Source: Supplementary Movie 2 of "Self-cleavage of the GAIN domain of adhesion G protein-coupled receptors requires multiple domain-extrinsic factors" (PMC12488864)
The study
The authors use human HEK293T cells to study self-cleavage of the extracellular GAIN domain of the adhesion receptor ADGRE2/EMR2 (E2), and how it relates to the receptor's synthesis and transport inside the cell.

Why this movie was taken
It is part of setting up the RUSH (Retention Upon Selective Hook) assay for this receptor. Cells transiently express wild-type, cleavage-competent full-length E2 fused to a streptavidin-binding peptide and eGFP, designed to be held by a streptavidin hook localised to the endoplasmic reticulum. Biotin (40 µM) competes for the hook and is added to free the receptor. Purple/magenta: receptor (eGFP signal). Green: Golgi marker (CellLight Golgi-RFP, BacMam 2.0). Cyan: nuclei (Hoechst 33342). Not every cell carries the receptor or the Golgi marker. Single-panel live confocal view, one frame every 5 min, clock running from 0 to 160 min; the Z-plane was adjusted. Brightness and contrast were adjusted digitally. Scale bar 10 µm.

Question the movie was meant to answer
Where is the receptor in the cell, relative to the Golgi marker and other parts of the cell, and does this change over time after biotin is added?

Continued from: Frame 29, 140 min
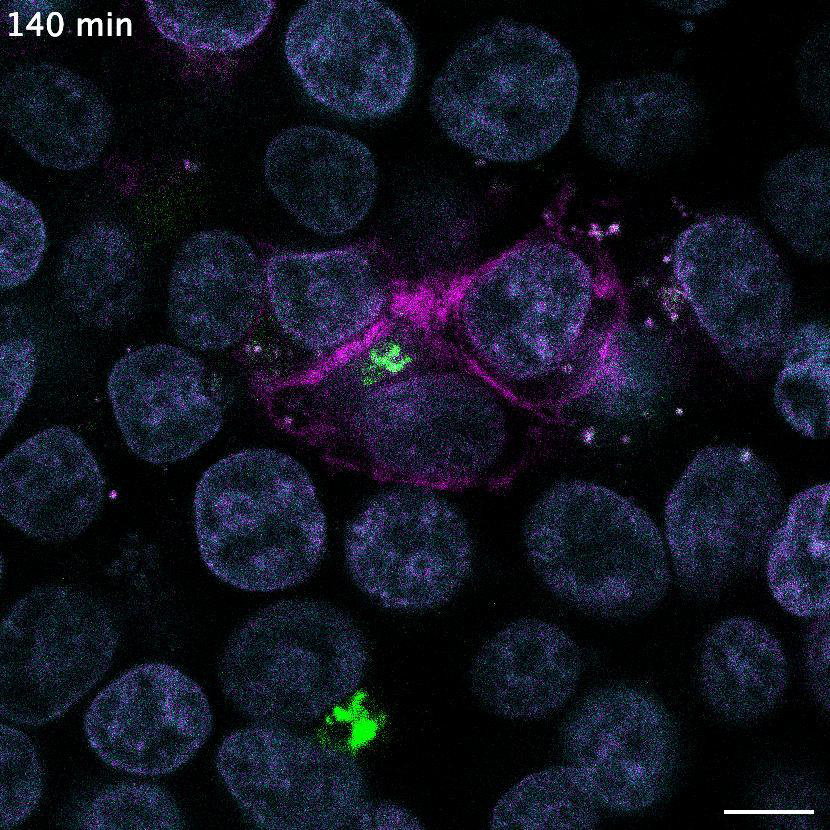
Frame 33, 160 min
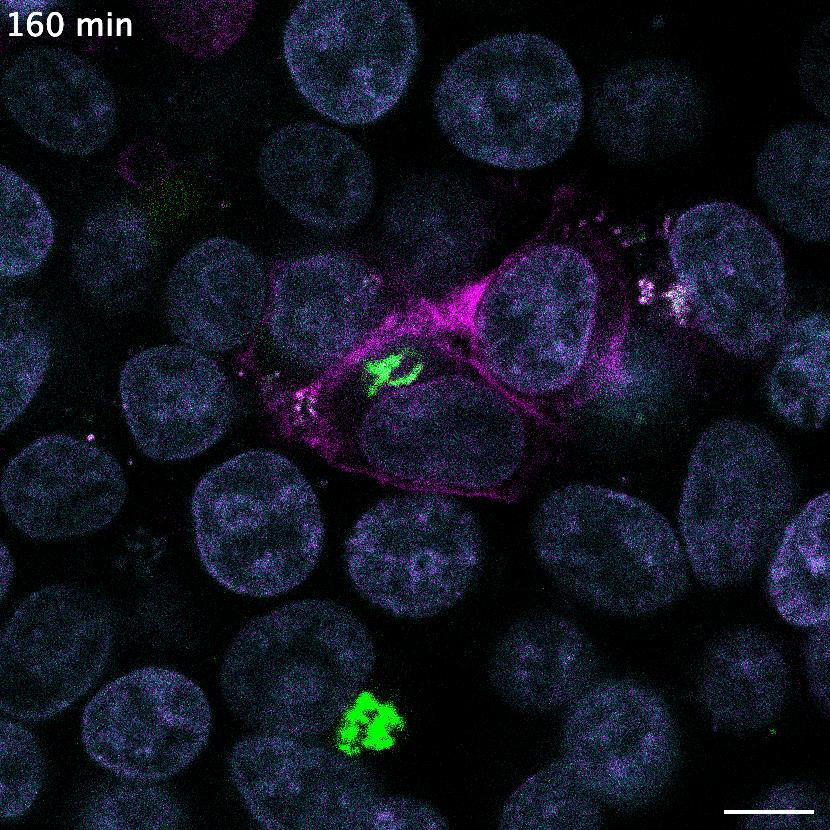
E2 ends the movie mainly at the plasma membrane, and the contact between the three receptor-positive cells keeps reshaping. Receptor there separates into two patches at 145 min, merges into a dense mass at 150 min, loosens into layered strands by 155 min and gathers into a wedge against the bright neighbour's nucleus by 160 min. Such reversible rearrangement still favours folding membrane, probably actin-driven, though clustered endosomes remain possible.

The bright neighbour's rod-shaped body returns at 150 min as a bright oval with a darker centre, then fades by 160 min. Its dimming at 140 min was therefore probably loss of focus, not dispersal. The hollow look also makes a large vacuole or whorled membrane plausible, alongside the retained store I proposed.

The weakly expressing cell's Golgi opens into a looped ribbon that still carries mostly marker, so E2 shows no second bulk transit. Puncta at that cell's outer edge give signal in several channels, suggesting lysosomal autofluorescence rather than internalised receptor.

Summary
E2 enters the ER membrane as it is made. A streptavidin hook holds it there until biotin displaces the binding peptide, letting the waiting pool move through the Golgi to the surface. At 0 min, receptor marks nuclear envelopes and ER, with some already in one marked Golgi. It fills that Golgi by 5 min and remains concentrated there through 25 min, then drains steadily to 65 min while the marker holds. Surface-like outlines appear around 25 min and become convincing by 45 min, while the bright neighbour's juxtanuclear mass fades. From 65 to 160 min E2 is mainly peripheral. The marked Golgi keeps a low, steady level of receptor, suggesting residual transit or recycling without a second wave.

The third bright cell leaves the section at 25 min, so its export cannot be followed, and its overlapping membrane may contribute to some dense border patches.

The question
The movie answers this partly, but its main sequence is clear. E2 shifts from ER (0 min), to overlap with the Golgi marker (5–25 min), to cell borders with little Golgi overlap (65–160 min). The receptor-to-marker ratio in the marked Golgi is about 1.4 at 5–25 min, 0.95 at 45 min and 0.6 by 65 min, in display-adjusted signal. The receptor-negative Golgi stays at background throughout, ruling out bleed-through as the explanation. The companion movie of the same assay with an ER marker shows the same order in more cells: juxtanuclear clusters by 5–10 min and outlines by about 45–65 min. There, the brightest cells still hold large internal stores at 120 min.

Golgi passage is marker-supported in only one receptor-positive cell, which already had receptor there at 0 min. A second marked cell, later outlined by receptor, shows no receptor concentration in its Golgi at 10–20 min. The plasma membrane is inferred from position and persistence, without a surface marker. Refocusing, especially between 20 and 25 min, limits judgement of ER depletion and exact timing. Without a no-biotin control, the movie cannot prove that biotin caused the movement, and eGFP cannot report GAIN-domain cleavage.

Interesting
The bright neighbour's rod-shaped body (25–155 min, dimming and returning) outlasts the Golgi wave, gives receptor signal only, and looks hollow at 150 min. It could be stacked ER, an aggregate or a vacuole holding unreleased receptor. Its persistence is fairly certain, its identity is not. ER and lysosome markers with correlative electron microscopy would distinguish these.

Receptor patches at cell contacts repeatedly gather and spread (105–160 min). Actin-driven folding is plausible, but focus changes, overlapping cells or clustered endosomes are alternatives; confidence is low to moderate. Z-stacks with a membrane dye, surface-only labelling and actin inhibition would test this.

A receptor-negative cell takes about 75–80 min from visible condensation (5 min) to anaphase (80–85 min), which seems long. In RPE1 cells, nuclear-envelope breakdown to segregation takes about 20 min in low light and longer under strong illumination (PMC10620154), though HEK293T cells may differ. Straggling chromosomes could have kept the spindle checkpoint active, or Hoechst and laser exposure could have slowed division. The timing is clear, but one cell cannot establish a cause. Compare mitotic durations with lower light doses, without Hoechst and without biotin.

